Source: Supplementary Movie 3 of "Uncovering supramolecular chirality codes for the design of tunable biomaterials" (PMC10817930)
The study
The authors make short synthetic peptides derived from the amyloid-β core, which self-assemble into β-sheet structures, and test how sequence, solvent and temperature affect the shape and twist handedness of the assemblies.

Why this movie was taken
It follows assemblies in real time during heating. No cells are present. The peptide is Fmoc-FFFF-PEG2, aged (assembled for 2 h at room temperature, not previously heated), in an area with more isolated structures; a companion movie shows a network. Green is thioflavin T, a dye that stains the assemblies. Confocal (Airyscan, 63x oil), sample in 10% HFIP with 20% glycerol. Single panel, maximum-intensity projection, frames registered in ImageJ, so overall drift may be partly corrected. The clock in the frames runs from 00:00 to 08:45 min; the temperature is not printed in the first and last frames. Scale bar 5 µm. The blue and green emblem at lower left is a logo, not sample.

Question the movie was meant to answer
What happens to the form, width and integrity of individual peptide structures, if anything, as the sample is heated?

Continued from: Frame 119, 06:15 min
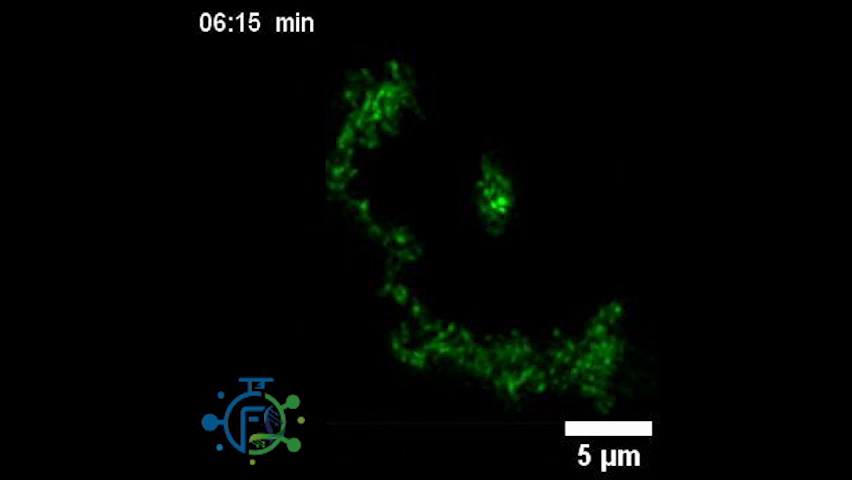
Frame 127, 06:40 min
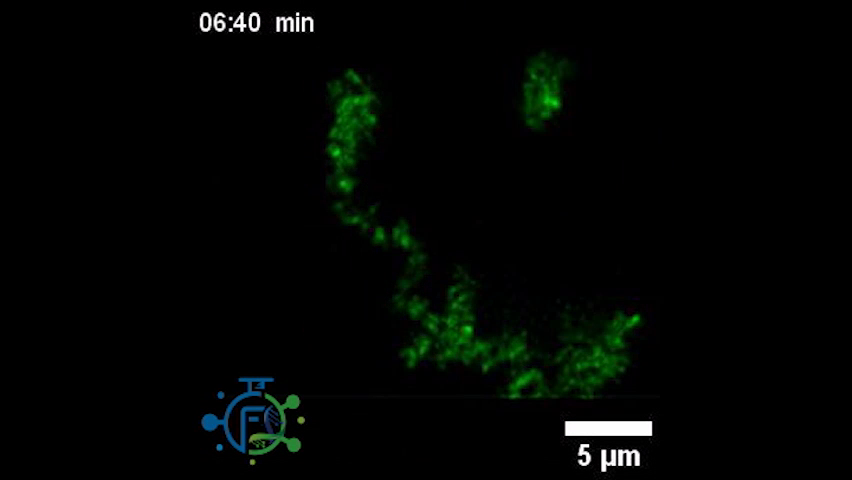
The assembly refolds, and its two lobes stay linked by faint grains rather than by a broad bridge. The central lobe, a long band at 06:15, now has an arm about 4 µm tall standing near the strand junction, probably existing grains swung up or turned into view. Its far end forms a small loop, with a mostly dark notch about 1 µm wide between it and the outer lobe. A dim row of grains still crosses above the loop, and the loop's base approaches the outer lobe at the edge of the imaged area, so the notch is thinning or folding of the bridge and not a demonstrated heat-driven break. Both lobes are cut off by that lower edge, so further contacts may lie beyond it.

The tuft swings into line with the upper strand, making a straight column, again as a hinged clump would. The strand remains knotted, with one dark gap of about 0.5 µm, too small to establish rupture given earlier reversals. The haze now lies above the outer lobe, so it may be attached material turning in depth rather than released grains.

The free cluster travels about 6–7 µm and looks blockier, smoother and dimmer, probably from tumbling, a change of depth or motion during scanning. Thioflavin T still shows no general melting.

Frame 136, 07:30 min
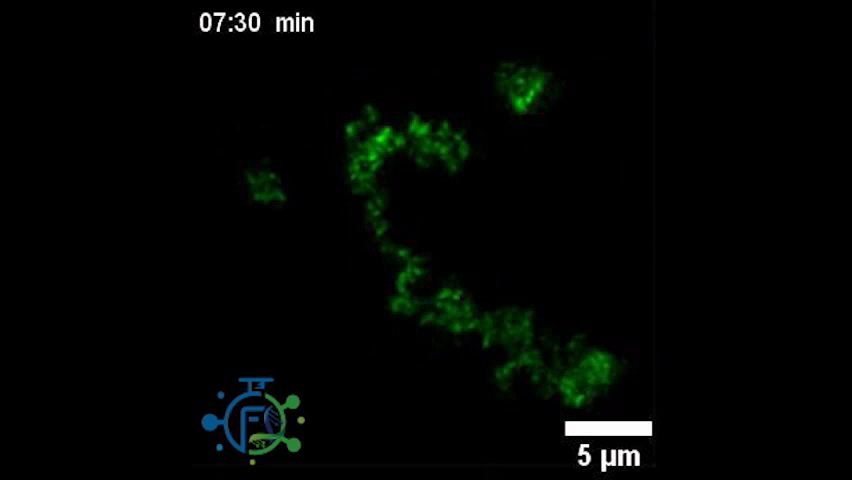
The assembly unfolds into a more open chain of clumps, and its two lobes stay linked. By 07:05 they line up as a nearly continuous slanting row, joined by thin runs of grains. By 07:30 the outer lobe gathers into a dense clump about 3 µm across, still joined through sparse but brighter grains. The arm beside the strand junction disappears into this layout, consistent with refolding.

The weakest place is the middle of the strand, where at 07:05 a dark gap of about 0.3 µm separates two grains. Grains bridge it again by 07:30, so tilt or stretching is likelier than rupture, although a contact that opened and re-formed is possible. The assembly's projected area dips from about 50 to 43 µm² at 07:05 and recovers only in part; overlap of clumps, tilt or shed peptide could each do this.

The tuft first bends over at 07:05, then forms a hook with an arm about 3–4 µm long. It is probably a folded chain opening out; docking of another aggregate is possible, but the known free cluster remains about 3 µm away. The strand below stays thin and knotted, with its lower bend becoming sharper.

A small cluster appears on the strand's outer side. It probably drifted in, though a released fragment cannot be excluded. Grain size and thioflavin T brightness still give no sign of general melting.

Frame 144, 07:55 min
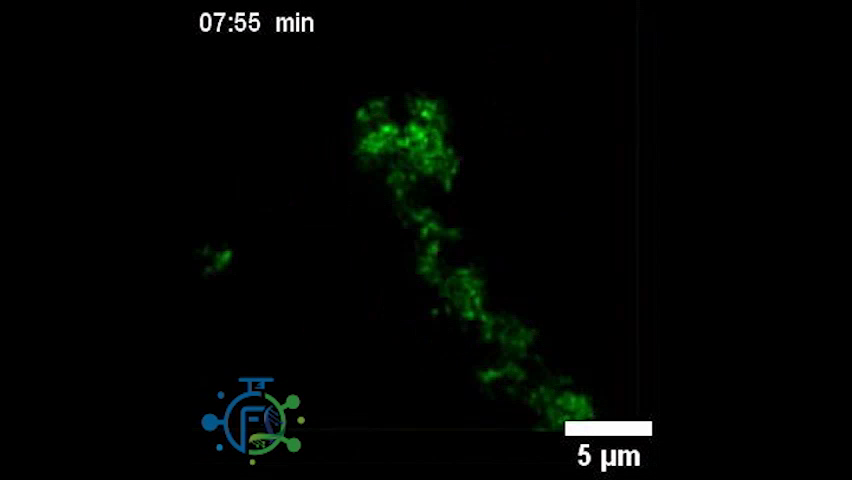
The assembly straightens along most of its length while its tuft folds up, so its clumps are still turning on linked contacts rather than separating. The lower strand's sharp bend opens, and strand and central lobe now form one nearly straight, beaded diagonal. The bend was therefore not a locked-in shape, and thermal motion or flow could have pulled it open. The hook's arm swings in beside the tuft, making a notched head about 6 µm wide. That fits a folded chain better than a newly docked aggregate, though docking is not excluded.

The weakest-looking links are the neck beneath the head and the connection to the outer lobe, both reduced to sparse grains. Neither shows a clear break, and the outer lobe is now cut off by the edge of the imaged area.

The larger free cluster has left view, probably by drift. The small one, if the same object, moves about 5 µm away and looks smaller, perhaps through tilt or depth; some dissolution is possible. The assembly's grains keep their thioflavin T signal, with no general melting.

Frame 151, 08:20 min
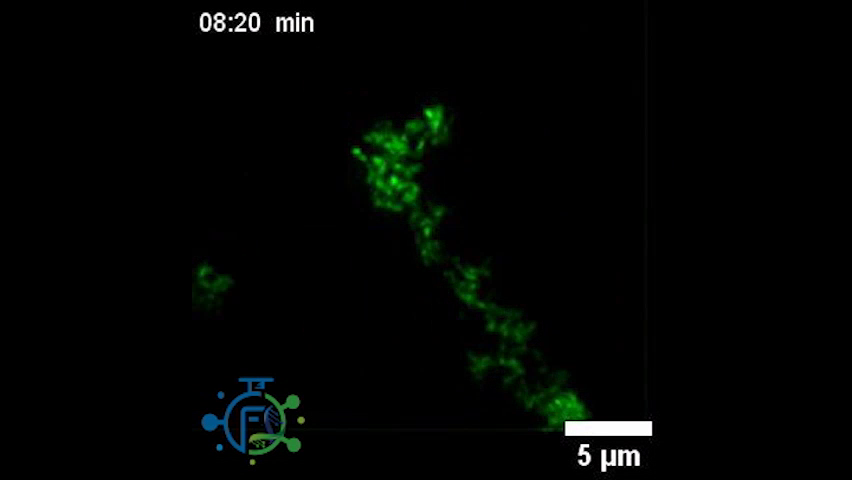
The assembly's head folds down over its own neck while the lower half barely moves, so bending is concentrated near the top. The head, notched and about 6 µm wide at 07:55, becomes a compact mass 3–4 µm wide with a knob leaning out from its top, and its base sits roughly 1–2 µm lower, directly on the strand. The sparse neck I called weak therefore probably shortened or was covered by folding, rather than thinning toward a break.

The weakest link is now lower, where a mostly dark gap of about 1 µm separates the upper strand from the next clump, which has opened from a rounded mass into a sparse fork. Heat may have loosened grain contacts here, but the two sides stay aligned and earlier gaps closed, so tilt or stretching remains likely. The connection to the outer lobe looks fuller.

The small free cluster, if the same object, now looks larger and looped, so its earlier shrinkage was probably tilt, not dissolution. Grain size and thioflavin T signal persist, with no general melting.

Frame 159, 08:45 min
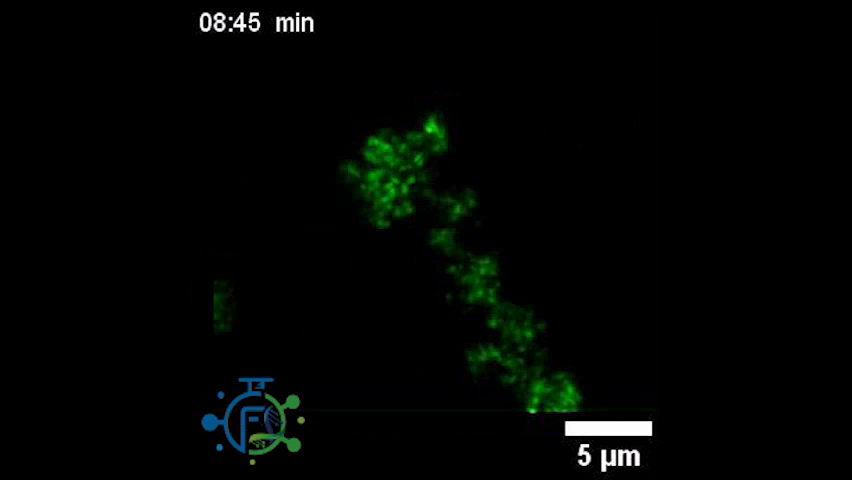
The assembly reaches the end of the recording still a loosely jointed chain of granular clumps, bent but not clearly broken. The head's main mass, about 4–4.5 µm wide, is only slightly wider than before and keeps its knob; its base now hangs beside the strand, probably by turning. The upper strand appears as two offset knots, the upper one tied to the head by only a faint thread. The base of the head and the top of the lower knot are cut flat at the same level, so the assembly probably shifted while it was being scanned; that shift, rather than buckling or rupture, may have made both the offset and the dark gap of up to 0.5 µm between the knots. The dark gap below narrows and the sparse fork refills into a compact clump, favouring tilt or stretching over a heat-driven break.

The outer lobe and free cluster are cut off by the imaged area, not visibly dissolved.

Over 8:45 min the strand's width changes mostly reversed, and thioflavin T grains kept their size and brightness without general melting or a resolved twisted fibre. The assembly's projected area, however, fell by almost half, from about 84 to 44 µm², and most of that went from the lobes. Folding into overlap, tilt beyond the imaged depth and cropping can explain much of it; shed peptide is not excluded. With no printed temperature, I cannot set a stability limit.

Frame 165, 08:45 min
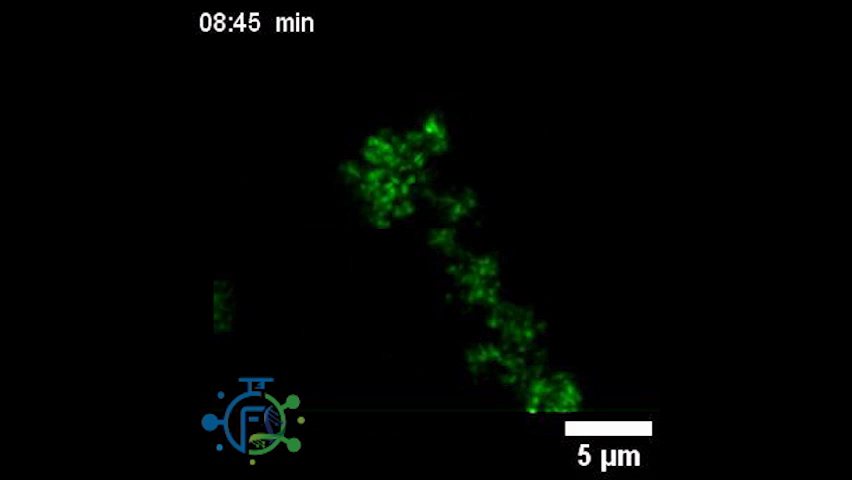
The assembly shows no new behaviour here, because the clock stays at 08:45 and every grain keeps its place: this is the last recorded moment held on screen. The stillness therefore does not mean that the peptide stopped moving, stiffened or settled into a more stable packing. The head, the knotted strand and the outer lobe cut off by the imaged area are simply those already described.

Whether the last contacts held or broke after this moment cannot be known from this movie.

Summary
Fmoc-FFFF-PEG2 forms a porous, jointed aggregate of thioflavin T-binding grains, probably held together by β-sheet hydrogen bonding and aromatic stacking, with looser contacts between clumps. At 00:00 a tuft and a winding strand lead to a porous cluster about 11 µm across, which resolves into two lobes by 00:25. From 00:50 to 06:15 arms swing, rings open and close, and the strand zigzags at 02:30 and relaxes by 02:55. Many lost parts reappear, so folding, turning and depth explain more than growth or melting. The lobes do not regain their first extent, however: their projected area falls from about 60 µm² to 41 by 01:40 and about 32 by 06:15, while the tuft stays near 13. From 03:20 to 07:30 a separate cluster tumbles nearby, never closer than about 2 µm in projection. The link between the lobes is faint at 06:40 but persists; a 0.3 µm gap opens in the strand at 07:05 and is bridged by 07:30. The assembly straightens at 07:55, its head folds down at 08:20, and it ends at 08:45 as a head on a chain of clumps.

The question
This movie answers the question partly. Form changes greatly: the S-shaped strand and broad cluster become a head and clumpy diagonal chain. Strand width fluctuates between about 0.7 and 1.1 µm on average with no lasting thickening. Integrity is largely retained: grains keep their size and brightness, no general melting occurs and no rupture is proven, although the gaps at 07:05 and 08:45 remain ambiguous. The total projected area nonetheless falls by almost half, from 84 to 44 µm². Overlap, tilt out of depth and cropping can hide material, so this is not a measure of peptide loss, but loss is not excluded. No twisted fibre is resolved, and none could be: the annealed ribbon in the study's tomogram is about 60 nm wide.

No temperature is printed and there is no unheated control, so these changes cannot be assigned to heating. In the companion network movie the sample warms by about 1 °C per minute from 25 °C; the signal first falls by about a quarter, and grain contrast rises little by 33.5 °C but nearly threefold by 60 °C. If the same ramp was used here, this recording stopped near 34 °C, before most of that response.

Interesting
1. The aggregate moves like stiff clumps on compliant joints (02:30–02:55, 05:25–05:50); at 05:50 the tuft swings about 3.5 µm sideways while the lobes stay put. Few, weak contacts could bear most bending. I am moderately confident. Faster 3D imaging at constant and rising temperature, plus optical-tweezer pulling, would separate thermal motion, flow and contact softening.

2. The lobes shrink in projection while the tuft does not (00:00–06:15). Bleaching or a warmer dye should affect both, so compaction, tilt or local shedding is likelier. My confidence is high that the area falls and low about why. Volumetric total signal through heating and cooling, with unheated controls, would test this.

3. The free cluster moves 0.5–6.6 µm per 25 s relative to the assembly (03:45–07:30), about 3.5 µm on average (root mean square). My rough estimate for a 3 µm sphere diffusing in 20% glycerol is about 3 µm, so heating-driven flow is not needed. My confidence is moderate. Many free clusters tracked in 3D at fixed temperatures would test it; it never came near enough here to show whether PEG-covered surfaces resist sticking.

